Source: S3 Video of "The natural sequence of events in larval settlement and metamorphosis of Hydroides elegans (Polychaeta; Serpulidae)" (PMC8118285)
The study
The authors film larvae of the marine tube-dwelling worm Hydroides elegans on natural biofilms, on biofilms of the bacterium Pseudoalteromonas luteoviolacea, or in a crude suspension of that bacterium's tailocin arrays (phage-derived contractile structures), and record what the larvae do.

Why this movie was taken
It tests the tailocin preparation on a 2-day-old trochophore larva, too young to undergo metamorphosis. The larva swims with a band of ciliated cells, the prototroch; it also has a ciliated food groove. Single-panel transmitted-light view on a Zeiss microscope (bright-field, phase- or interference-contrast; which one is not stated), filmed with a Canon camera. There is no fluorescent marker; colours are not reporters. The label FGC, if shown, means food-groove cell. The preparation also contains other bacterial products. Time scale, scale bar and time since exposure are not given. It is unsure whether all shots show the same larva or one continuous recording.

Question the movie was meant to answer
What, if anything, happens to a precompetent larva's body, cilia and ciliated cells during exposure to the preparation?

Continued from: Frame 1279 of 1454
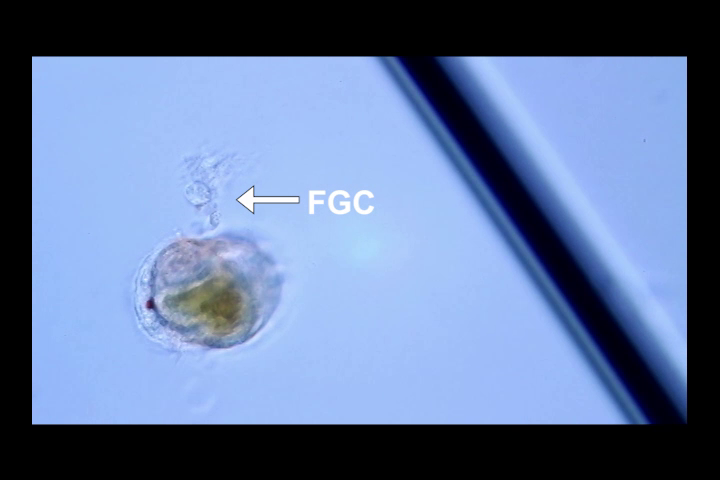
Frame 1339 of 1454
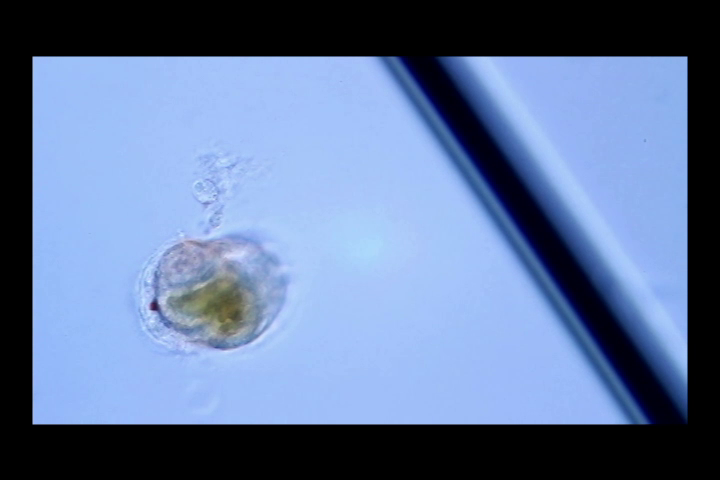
The larva sheds no further cells here, and it still neither rolls nor swims to any useful degree. Against the nearly fixed drop edge, the body slips only about 2–3% of its width, with the eyespot and gut holding their places within it. The shed food-groove cells do not simply follow it: they swing first one way and then back past their starting point, by up to about two-fifths of the largest cell's diameter. The loose strands stay with them. A back-and-forth swing that ends beside the same flank fits material on a flexible mucus or membrane tether, moved by water. Cilia still beating nearby, or on the shed cells themselves, could drive that water, but gentle flow in the drop would look the same.

The smaller cell next to the surface briefly shows a crisp, round outline and then looks irregular again. Slight refocusing or a small turn explains this better than swelling and bursting, because no new fragments appear. The largest cell stays round and discrete, so the cells are not visibly lysing over this short interval. The granular rim beside the eyespot also persists without releasing cells.

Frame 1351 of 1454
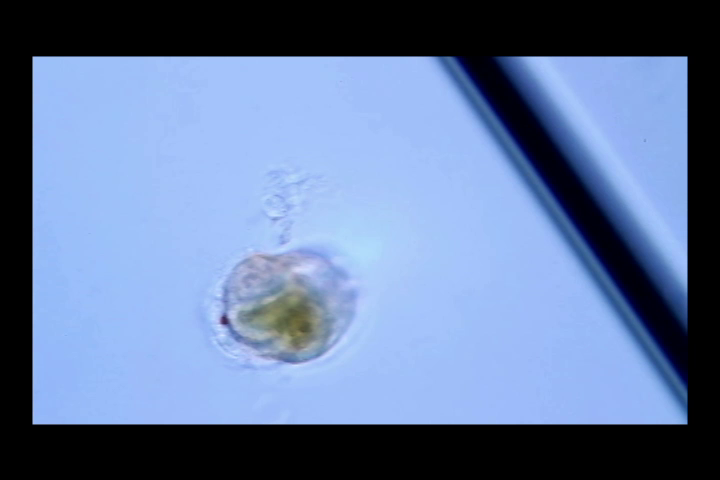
The larva shows no new response: it sheds no further cells and neither rolls nor visibly swims. Its displacement of about half a body width is matched by the drop edge and by a faint ring-shaped object in the water beside it, so the stage carried everything together. The eyespot, the gut and the shed food-groove cells keep their spacing. Because the water moved too, the cluster's staying put says little about a tether, and weakly beating cilia cannot be excluded.

The largest shed cell remains a discrete rounded body, and no new fragments appear. Its softer granules, like the fainter lumpy rim beside the eyespot, fit motion blur or slight defocus better than lysis.

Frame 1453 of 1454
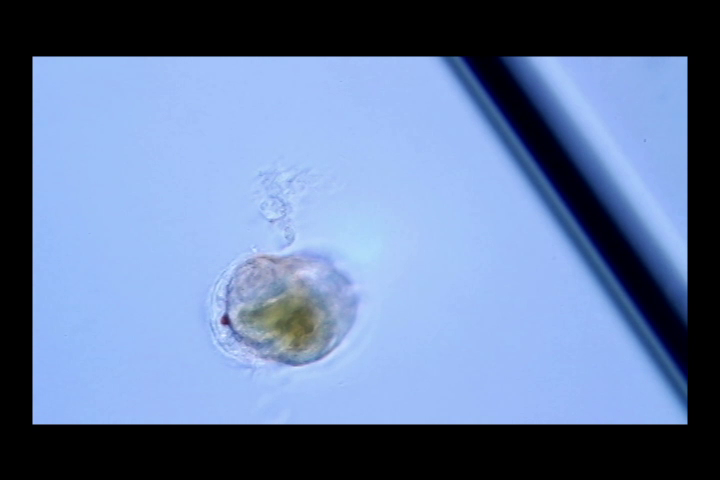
The larva ends the movie stalled, with its shed food-groove cells still beside it and no further cells coming away. With the drop edge nearly still for most of the interval, the body neither rolls nor swims. The cells and the strands beyond them rock together by about a fifth of the largest cell's diameter while the eyespot and gut stay almost fixed. They are not swept off, so they behave as one tethered mass in gently moving water. A few cilia may still be beating on this flank or on the shed cells, but slow flow in the drop cannot be excluded.

The largest shed cell stays round and bounded, and the smaller one near the surface regains a curved outline after refocusing, so neither is visibly lysing. Sharper focus resolves the lumpy rim beside the eyespot into a continuous granular band outside a darker inner contour. This suggests an attached layer, perhaps swollen prototroch or anterior epithelium, and weakens the idea that cells there are coming loose.

The gut remains coherent, and no tube or juvenile form appears. The larva has shed the same ciliated cell types that a competent larva sheds in the companion film, without any sign here of the morphogenesis that follows there. Loss of ciliated cells uncoupled from metamorphosis therefore fits best, but the crude preparation does not identify the agent.

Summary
A *Hydroides* trochophore swims with its prototroch, a belt of multiciliated cells; food-groove cilia carry captured particles to the mouth. In frames 154–409, titled as a larva without tailocin arrays, the rim is smooth, long cilia radiate all round, and the body spins steadily: about 60 frames per turn in one shot, 140 in the next.

By frame 559, dated by a title card to 15 minutes after exposure, the outline is ragged and granular material clings to the waist. Through frames 616–1099 this debris turns with the body, so at least part is tethered. The larva still rolls and swims, covering about 1.2 body lengths in frames 952–1099, but a full roll takes about 270 frames. Some cilia survive, with weaker drive if playback rates match. At higher magnification (frames 1120–1453), rounded cells labelled as food-groove cells lie beside the surface with loose strands, rocking on a probable tether. The body barely moves, and the gut remains coherent. No tube or juvenile form appears. Only the 15-minute mark is dated; cuts may change larva or time.

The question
The movie answers partly. Compared with the unexposed control, the exposed larva has a frayed ciliary belt (frames 559–616), weak, uneven swimming (frames 811–1099), and later lies almost still beside rounded food-groove cells (frames 1120–1453). The gut and much of the body look intact. In a companion film, a competent larva sheds cilia, food-groove cells and prototroch cells 8–10 minutes after exposure and secretes a tube by 16 minutes; in another, a nudibranch veliger also loses cilia and velar cells. Shedding therefore needs neither competence nor this species. Arrays are known to bind prototroch and metatroch cilia of competent *Hydroides* larvae, with pores in the ciliary membrane (PMC11796346), a plausible direct route.

Three points stay open. Cells are seen already outside the body; their detachment is not shown. Prototroch cell loss rests largely on the captions. The control received no arrays, but no mock preparation is shown, so tailocins, other bacterial products and slide confinement cannot be separated. The final stall could also reflect contact or mucus.

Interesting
First, a filament persists at the leading, eyespot-bearing pole through much of frames 559–1099 while the waist frays. A similar filament stays on the head of the competent larva. If it is the apical tuft, sensory cilia may escape what damages feeding and swimming cells, perhaps because arrays bind there less. Confidence is moderate; the tuft was not labelled. Staining cilia for acetylated tubulin, with labelled arrays at timed exposures, would test it.

Second, the largest shed food-groove cell stays round and bounded from frame 1120 to 1453. Some cells may therefore lose adhesion before their membranes fail visibly. Confidence is moderate for intact outlines, low for mechanism. A membrane-impermeant dye, junction staining and caspase assays could separate extrusion, lysis and apoptosis; preparations lacking the arrays or single effectors would test the agent.

Third, a continuous granular band lies outside a darker contour beside the eyespot, clearest at frame 1453. It could be swollen epithelium, lifting cuticle or normal anatomy at this focus. Confidence is low. Optical sections of one membrane-labelled larva before and during exposure, beside a buffer control, would decide.

